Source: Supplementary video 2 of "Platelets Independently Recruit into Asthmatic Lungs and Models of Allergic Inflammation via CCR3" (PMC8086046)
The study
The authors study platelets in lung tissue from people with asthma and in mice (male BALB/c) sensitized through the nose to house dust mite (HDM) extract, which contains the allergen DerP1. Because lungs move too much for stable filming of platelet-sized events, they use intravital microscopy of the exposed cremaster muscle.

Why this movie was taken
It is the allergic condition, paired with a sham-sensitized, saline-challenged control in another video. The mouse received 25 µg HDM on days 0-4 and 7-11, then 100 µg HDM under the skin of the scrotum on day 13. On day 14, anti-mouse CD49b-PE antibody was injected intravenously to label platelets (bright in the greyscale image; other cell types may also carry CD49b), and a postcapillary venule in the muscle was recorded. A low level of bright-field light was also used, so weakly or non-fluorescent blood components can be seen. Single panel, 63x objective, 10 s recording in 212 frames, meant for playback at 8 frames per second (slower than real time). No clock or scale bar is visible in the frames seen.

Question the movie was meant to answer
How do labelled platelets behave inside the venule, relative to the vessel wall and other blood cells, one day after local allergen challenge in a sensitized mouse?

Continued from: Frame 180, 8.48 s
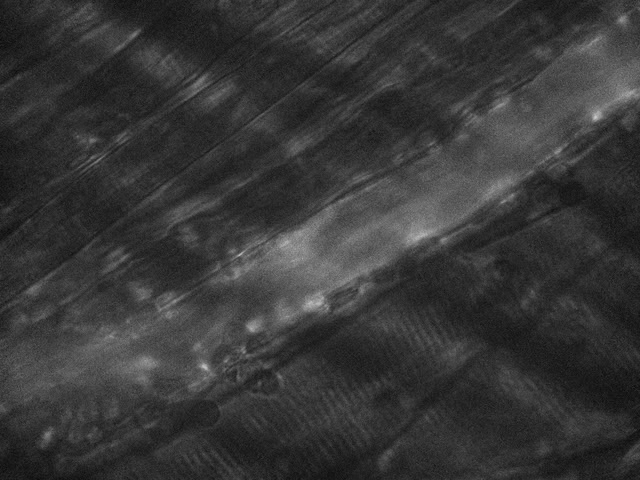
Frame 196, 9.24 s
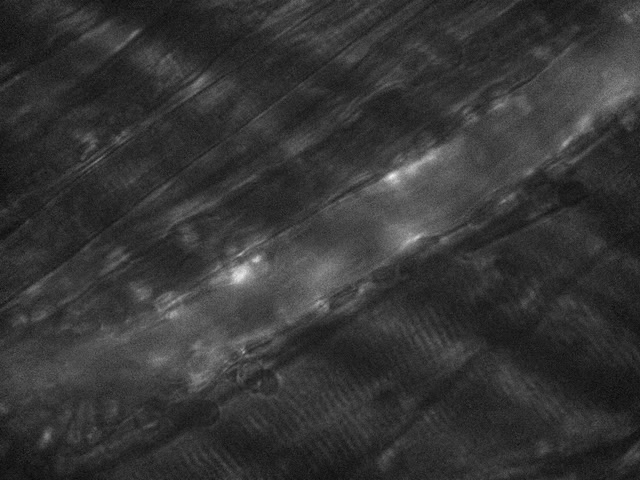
An unlabelled round cell creeps along the endothelium beside the perivascular cell while CD49b-positive material repeatedly drapes over it, the closest association of platelets with another moving cell so far. It advances only about 5 µm in roughly 0.7 s. Labelled arcs follow its luminal outline at about 8.5-8.7 s and again at 9.0-9.1 s. Platelets may be binding a slowly rolling leukocyte, or flow may be bending them around it. The sharp spot there holds until about 8.7 s, then dims as the cell comes up to it, leaving grainy, fainter signal, so its attachment was not lasting.

On the opposite wall, labelled clusters appear by 8.63 s, near the beaded strip. The upstream one shifts slowly downstream over about 0.5 s towards a nearly fixed neighbour, and by the end intense signal sits there. Translocation on short-lived bonds, then joining held platelets, would explain this. Farther upstream, a bright point with an upstream tail is a late arrival.

Far upstream on the oval cell's wall, the compact spot holds until about 8.7 s, then creeps and fades, with beaded label strung out downstream of it. At the oval cell, a bright streak just upstream is followed by brightening of the anchored cluster, then a faint remnant: another brief load on an anchor that persists.

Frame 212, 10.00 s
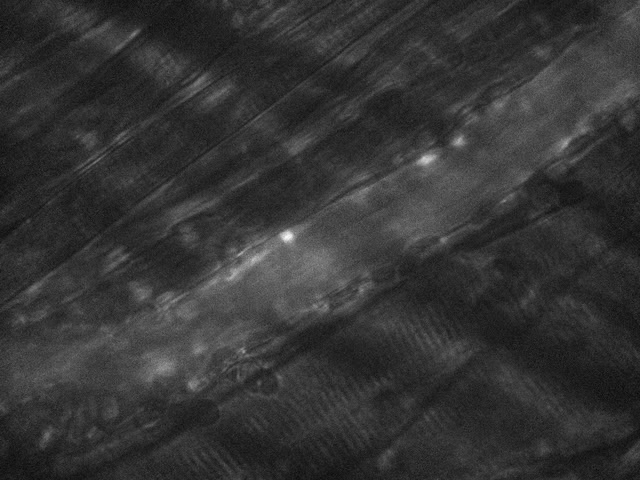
Platelet-bearing material on the opposite wall is still alternating between arrest and release. The intense cluster there breaks within about 0.14 s into a weaker, beaded streak along the endothelium, so the accumulation in my last note was only a temporary load. A labelled spot then appears just upstream by 9.62 s, sharpens and creeps only slightly downstream until the end, consistent with a slowly translocating or briefly arrested platelet or very small aggregate. Farther upstream, another spot barely shifts for about 0.24 s and a brighter one joins it in the last frame, too late to judge.

Near the perivascular cell, CD49b-positive material again outlines the unlabelled round cell, at about 9.3-9.5 s, while that cell keeps creeping downstream. Repeated draping over a moving cell supports platelet contact with a slowly rolling leukocyte, though diverted flow is not excluded. The arc then disperses.

On the oval cell's wall, the upstream patch holds for about 0.24 s, then goes. The cluster beside the oval cell brightens to about 9.5 s, then fades almost completely from about 9.7 s, so even this longest-held material may have been released or lost from focus.

Over 10 s, platelets mostly make brief, repeated wall contacts, with few lasting ones. Whether allergen causes this needs the control.

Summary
In a venule, flow carries platelets past the endothelium, and adhesive bonds or contacts with leukocytes can slow or hold them. Here most CD49b-bearing material made brief wall contacts while mid-stream flow continued. A sharp labelled point stayed fixed on a stationary, unlabelled oval cell until about 2.4 s. As a passing body left, the point was lost or dragged about 3 µm downstream. Label then persisted at the oval cell's downstream end, creeping about as far again, until it nearly vanished after 9.7 s. A large labelled body braked at the wall from about 3.0 s, moved stop-and-go, passed the oval cell by 3.89 s and left by about 4.0 s. From about 4.3 to 7.5 s an unlabelled, leukocyte-sized round cell rolled along the same wall at roughly 10-20 µm/s, and labelled material arced over it. From about 8.5 s a round cell, the same or another, crept past the perivascular cell with similar arcs. On the opposite wall, a beaded strip and several spots paused, crept and left. No vessel-blocking aggregate formed.

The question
Labelled platelets, singly or as probable small aggregates, mostly pause, creep and release, with retention for seconds at a few wall sites. The frames at 3.22-4.08 s show slowing and release, 6.0-7.7 s a spot held for over 1 s and then released, and 0.00-2.4 s and 2.6-9.7 s longer retention at the oval cell. Arcs over moving round cells (5.92, 6.9-7.0, 8.5-9.1 and 9.3-9.5 s) suggest platelet-leukocyte contact, but diverted flow is not excluded. In the sham control video, label mostly streams past: by the same brightness test, no bright signal stayed in one place longer than about 1.3 s, against about 5.4 s here. Longer dwelling therefore goes with allergen, but one venule each, with different focus, shape and noise, cannot prove cause.

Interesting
First, platelets drape over rolling, unlabelled cells. I am fairly confident of the rolling, less of the binding. Labelling leukocytes, with P-selectin or PSGL-1 blockade, would test whether platelets stick to them.

Second, the large body moves in uneven steps (2.99-4.08 s). It could be a platelet aggregate, a platelet-coated leukocyte, or a CD49b-positive leukocyte. Natural killer cells label more faintly than platelets with anti-CD49b (PMC3176312), so a bare NK cell fits such a bright body poorly. Co-labelling CD41 with leukocyte markers would separate these.

Third, the long-held label slides along the oval cell rather than staying fixed. It may be re-caught in slower flow behind the cell, or move on bonds that break and re-form; this is a guess. Faster imaging with an endothelial label would test it.

